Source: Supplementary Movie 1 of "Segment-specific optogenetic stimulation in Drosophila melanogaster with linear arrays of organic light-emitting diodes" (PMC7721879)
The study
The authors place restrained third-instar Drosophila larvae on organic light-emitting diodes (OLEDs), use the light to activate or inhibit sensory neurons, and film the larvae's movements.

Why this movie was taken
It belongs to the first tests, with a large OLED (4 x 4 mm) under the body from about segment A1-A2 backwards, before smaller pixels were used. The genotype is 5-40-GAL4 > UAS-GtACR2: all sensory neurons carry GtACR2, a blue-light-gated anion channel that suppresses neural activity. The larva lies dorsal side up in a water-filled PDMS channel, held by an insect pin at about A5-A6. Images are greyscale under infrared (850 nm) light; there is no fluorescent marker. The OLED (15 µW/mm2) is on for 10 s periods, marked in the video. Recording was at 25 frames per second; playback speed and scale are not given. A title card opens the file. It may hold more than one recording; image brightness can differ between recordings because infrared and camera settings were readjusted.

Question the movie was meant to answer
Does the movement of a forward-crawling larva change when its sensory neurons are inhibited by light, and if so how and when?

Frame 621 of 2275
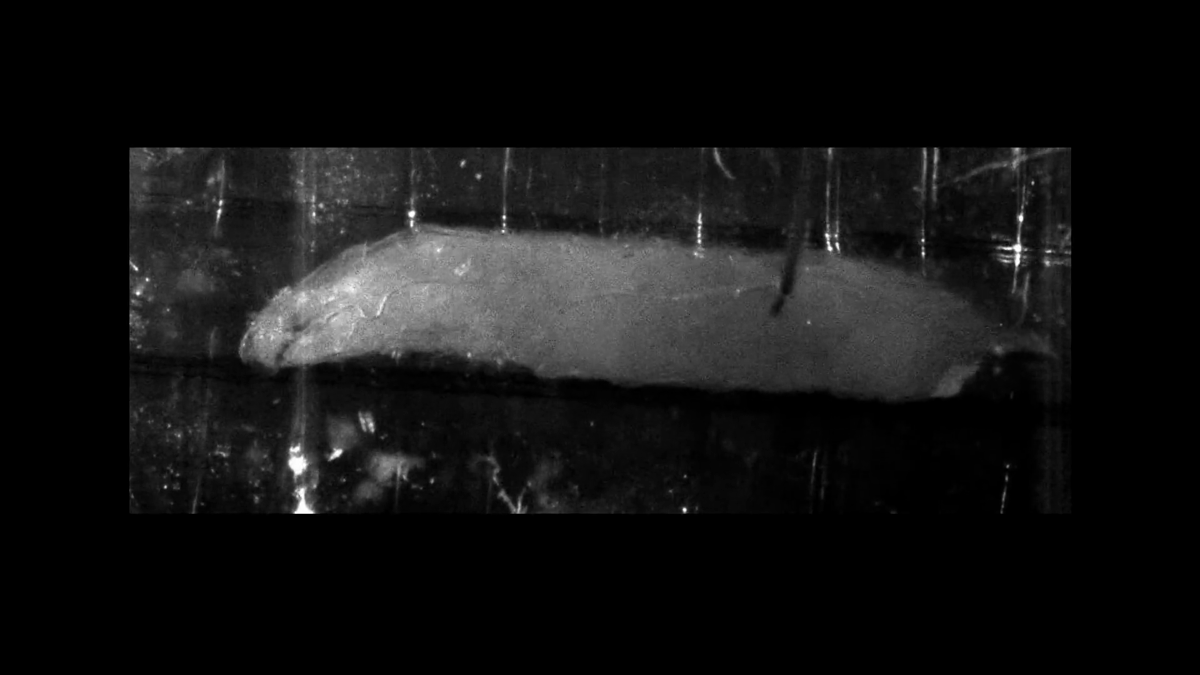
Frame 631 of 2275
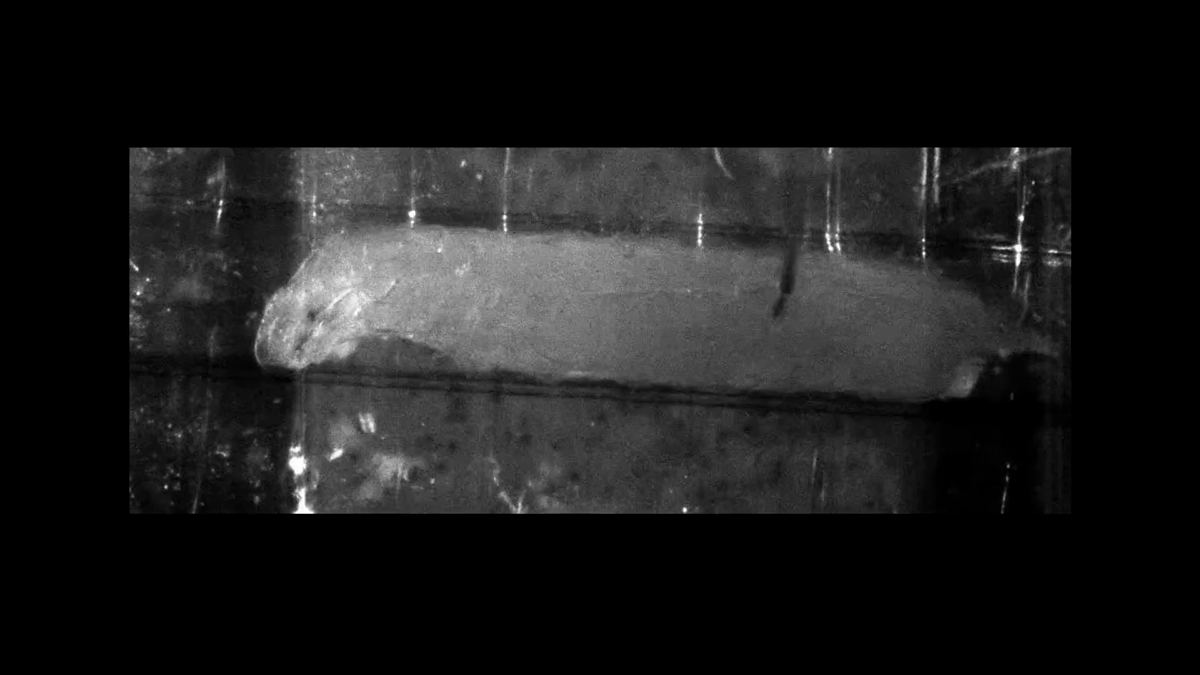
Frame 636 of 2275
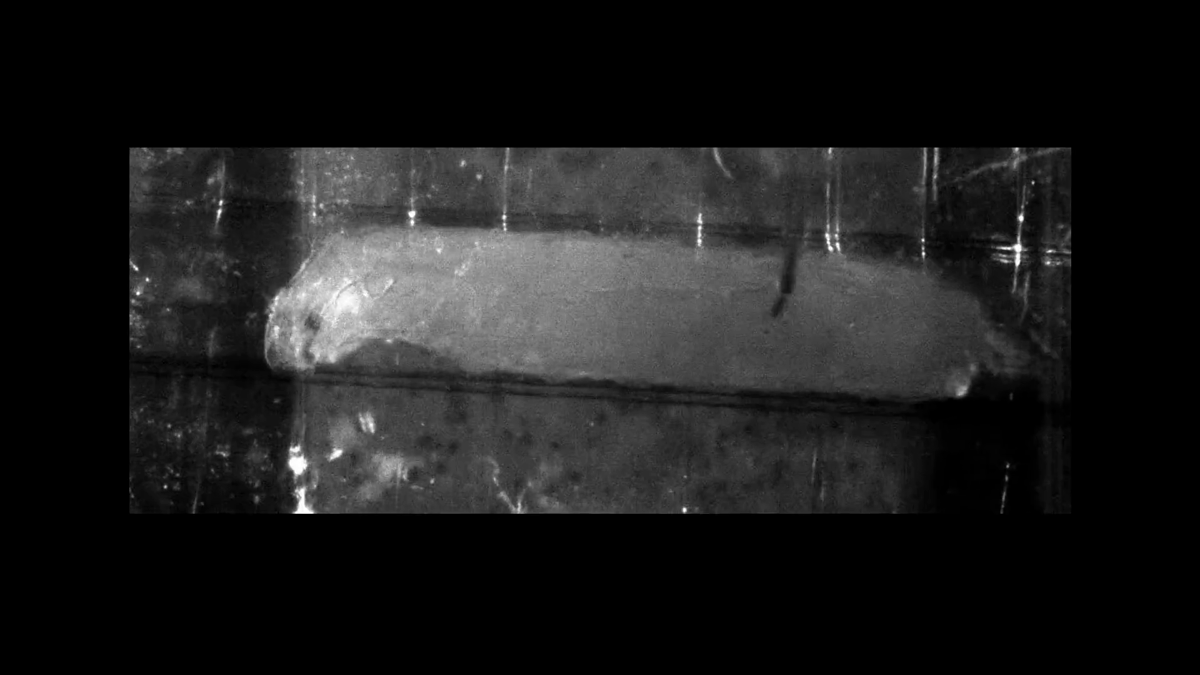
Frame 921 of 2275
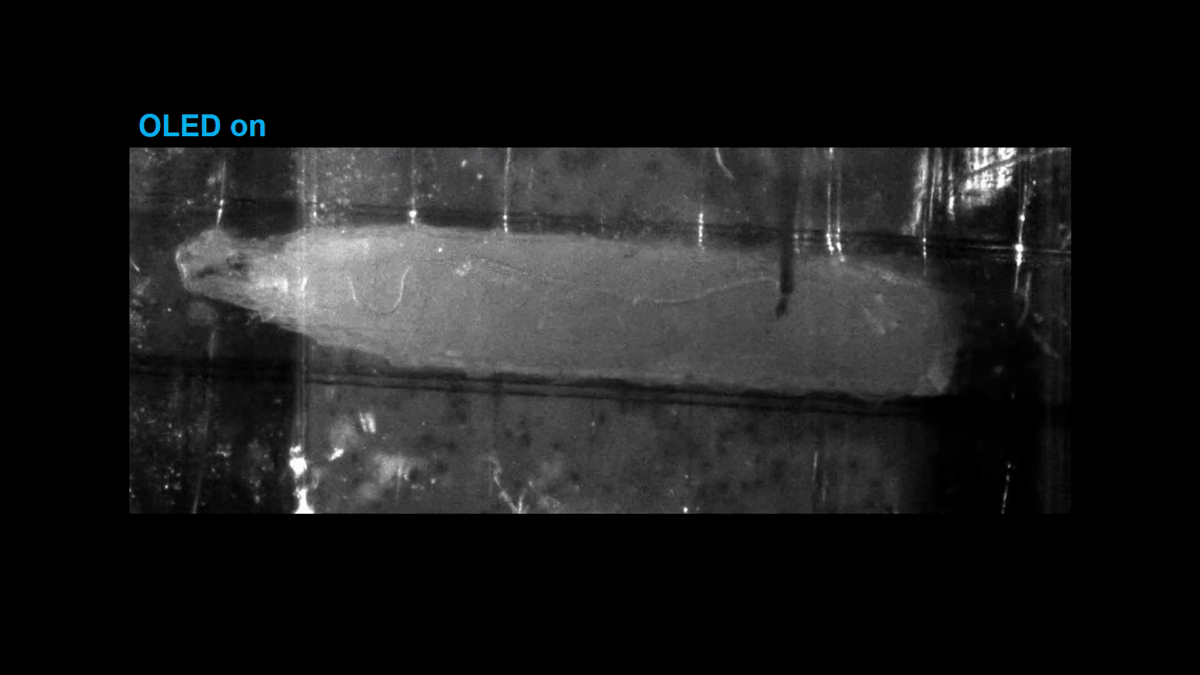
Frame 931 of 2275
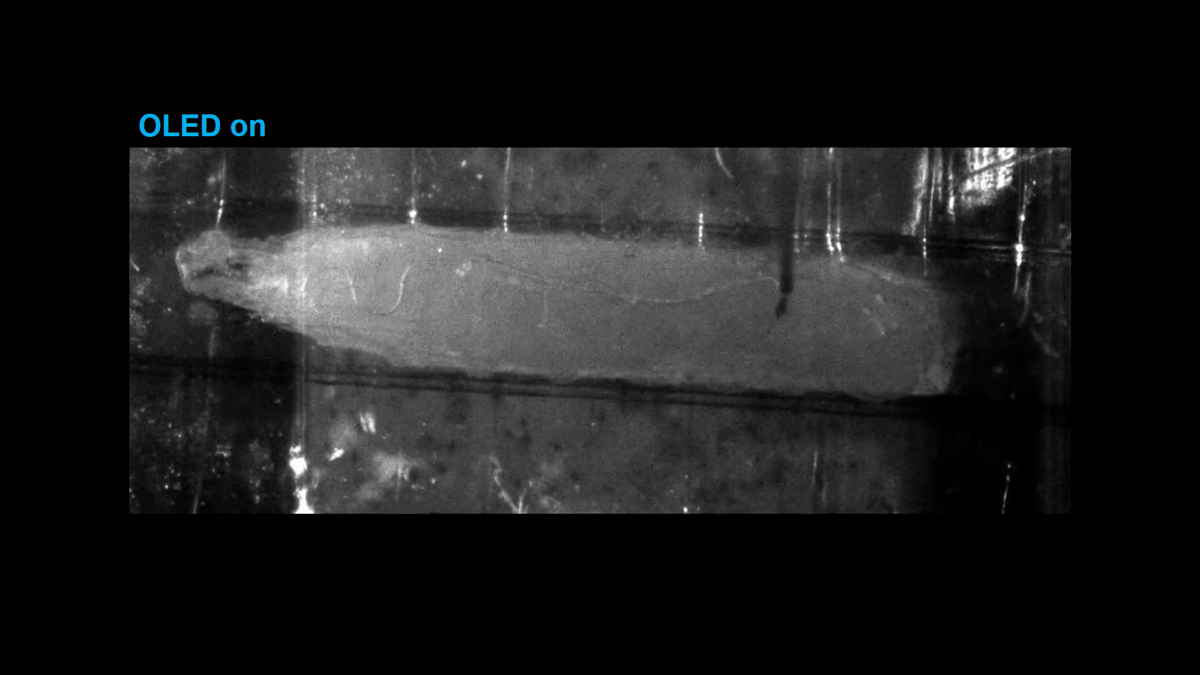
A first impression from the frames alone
Strides return promptly but the rhythm stays slower after the light. From the notes: tail pulls before and at light onset fall near 343, 439, 547 and 636-649, about 100 frames apart. After light they fall near 945, 1075 and within 1221-1246, so the intervals are about 130 and then roughly 150-165. The larva restarts within 0.3 s but does not regain its earlier tempo in the recorded 10 s, and the last interval is longer, not shorter. The second larva's post-light wave also arrives about 210 frames after the previous one, against 160 before, although part of that interval was lit, and its final wave is rather slow. Inference: 'reversible' may describe the ability to move but not stride frequency. Lasting causes could include altered chloride levels, sensory adaptation or lowered central arousal; fatigue and pin injury are plain alternatives.

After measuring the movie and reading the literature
No clear lasting slow-down after the light
After ten seconds of silenced body sensation, one pinned fly larva made two full crawling waves at about its earlier spacing and then paused before the next, so this film does not show a rhythm that stays slow.

The decisive tests, a sham period and a longer recording of GtACR2 larvae, do not exist in this material, and each larva gives only one or two intervals after light. What follows concerns two larvae, not the genotype.

A stride has a wave of contraction travelling from tail to head and a gap before the tail is next pulled forward. The first reader timed tail pulls and inferred a rhythm that stays slow.

Seen, in favour: larva 1 restarts about 10 frames after light-off, and its completed tail pulls are then 128 and 142 frames apart, against 107-117 before. The first interval contains an extra partial pull; the last is 118 by onset, because a one-sided lift precedes release. Larva 2's anterior strokes are 200-212 frames apart after light against 160-176 before, although about 30 of those frames are lit.

Seen, against: the only complete wave-to-wave interval after light in larva 1 is 96-104 frames at three body positions, against 100-120 before. Tail release and head retraction agree: 102 and 100, against 98-131. These are views of one interval, not replicates, and the interval holding the late pause is cut off by the clip's end. During that pause the head is lifted and swung. Larva 2's one fully dark interval is not longer: tail pull 168 against 196, tail release 165 against 187, meniscus 182 against 183.

The control larva (Movie 3) shows strides shortening steadily, with no slowing after the 15 µW/mm2 pulse: 150-156 frames before, 138-150 after. Supplementary Fig. 4 shows the same trend in several controls. That speaks against fatigue or pinning, but also against treating any pinned larva as highly irregular, which weakens my preferred reading.

The paper pools light-off waves in Fig. 3d and plots successive waves only for controls. Its dose series used 10 s breaks between pulses, so 'before' may not be an unexposed baseline; whether these clips belong to it is not stated. PMC3247229, the nearest paper, showed that sensory silencing slows waves; PMC10409504 showed that the interwave phase varies most.

Verdict: an irregular restart and one long pause in larva 1 are shown. A lasting slower rhythm is not supported. Ordinary irregularity is the likeliest account (about 70%, inferred). An effect on starting the next wave (about 15%) is open but rests on two events in one larva, and its mechanism is untested. Interwave gaps measured before and after light and sham in many larvae would settle it.

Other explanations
1. Lasting after-effect on stride frequency (chloride, adaptation, arousal): about 8%. For: longest tail interval comes last; controls tend to speed up. Against: spacing is unchanged in the first complete wave interval of larva 1 and in larva 2's dark interval.
2. After-effect limited to starting the next wave (double pulls, longer gaps): about 15%. For: both irregularities in larva 1 lie between waves. Against: one event of each kind in 1 of 2 larvae; no sham.
3. Fatigue or pin injury: about 5%. Against: the pinned control larva shortens its strides from 168 to 138 frames up to and after 15 µW/mm2, and Supplementary Fig. 4 shows several control larvae doing likewise. Not tested in GtACR2 larvae.
4. Splice or frame-rate artefact: about 2%. Lit periods are about 300 frames in both larvae, with no duplicate frames outside title cards.
Confound: the dose series used 10 s pulses with 10 s breaks, 2 and 9 before 15 µW/mm2. If these clips came from it, which is not stated, 'before' is itself a post-light window.

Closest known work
PMC3247229 (opened), the nearest: NpHR inhibition of sensory feedback neurons slows waves (1.23 to 4.62 s after 1 min of continuous stimulation); motor-neuron inhibition is called reversible. Same: optical sensory silencing slows crawling. Different: no post-light stride frequency for sensory silencing in the passages read.
PMC10409504 (opened): stride frequency in freely crawling larvae changes largely through the interwave phase. Same: larva 1's extra time lies between waves. Different: no silencing after-effect in the passages read.
PMC10239822 (abstract only): modelled sodium-pump memory in a larval motor neuron, a lead only.
Left as new: nothing established; only the untested idea in the novel case.

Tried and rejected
Tail edge alone: the last interval is 118-152 depending on definition, so other landmarks were added. Autocorrelation gives 96-104 for mid-body strips on both sides of the light; the tail strip gives 152 after light but no usable peak before (0.05), so it is not a comparison. In larva 2, tail-brightness crossings at 28 and above fall at light-on or light-off, where the OLED glow shifts the signal, so the earlier 165 against 190 was replaced by threshold 25 (165 against 187). Flow at x=700 in larva 2 was too weak to use. One script failed. Control strides during and after the 61 µW/mm2 pulse are irregular and were left out.

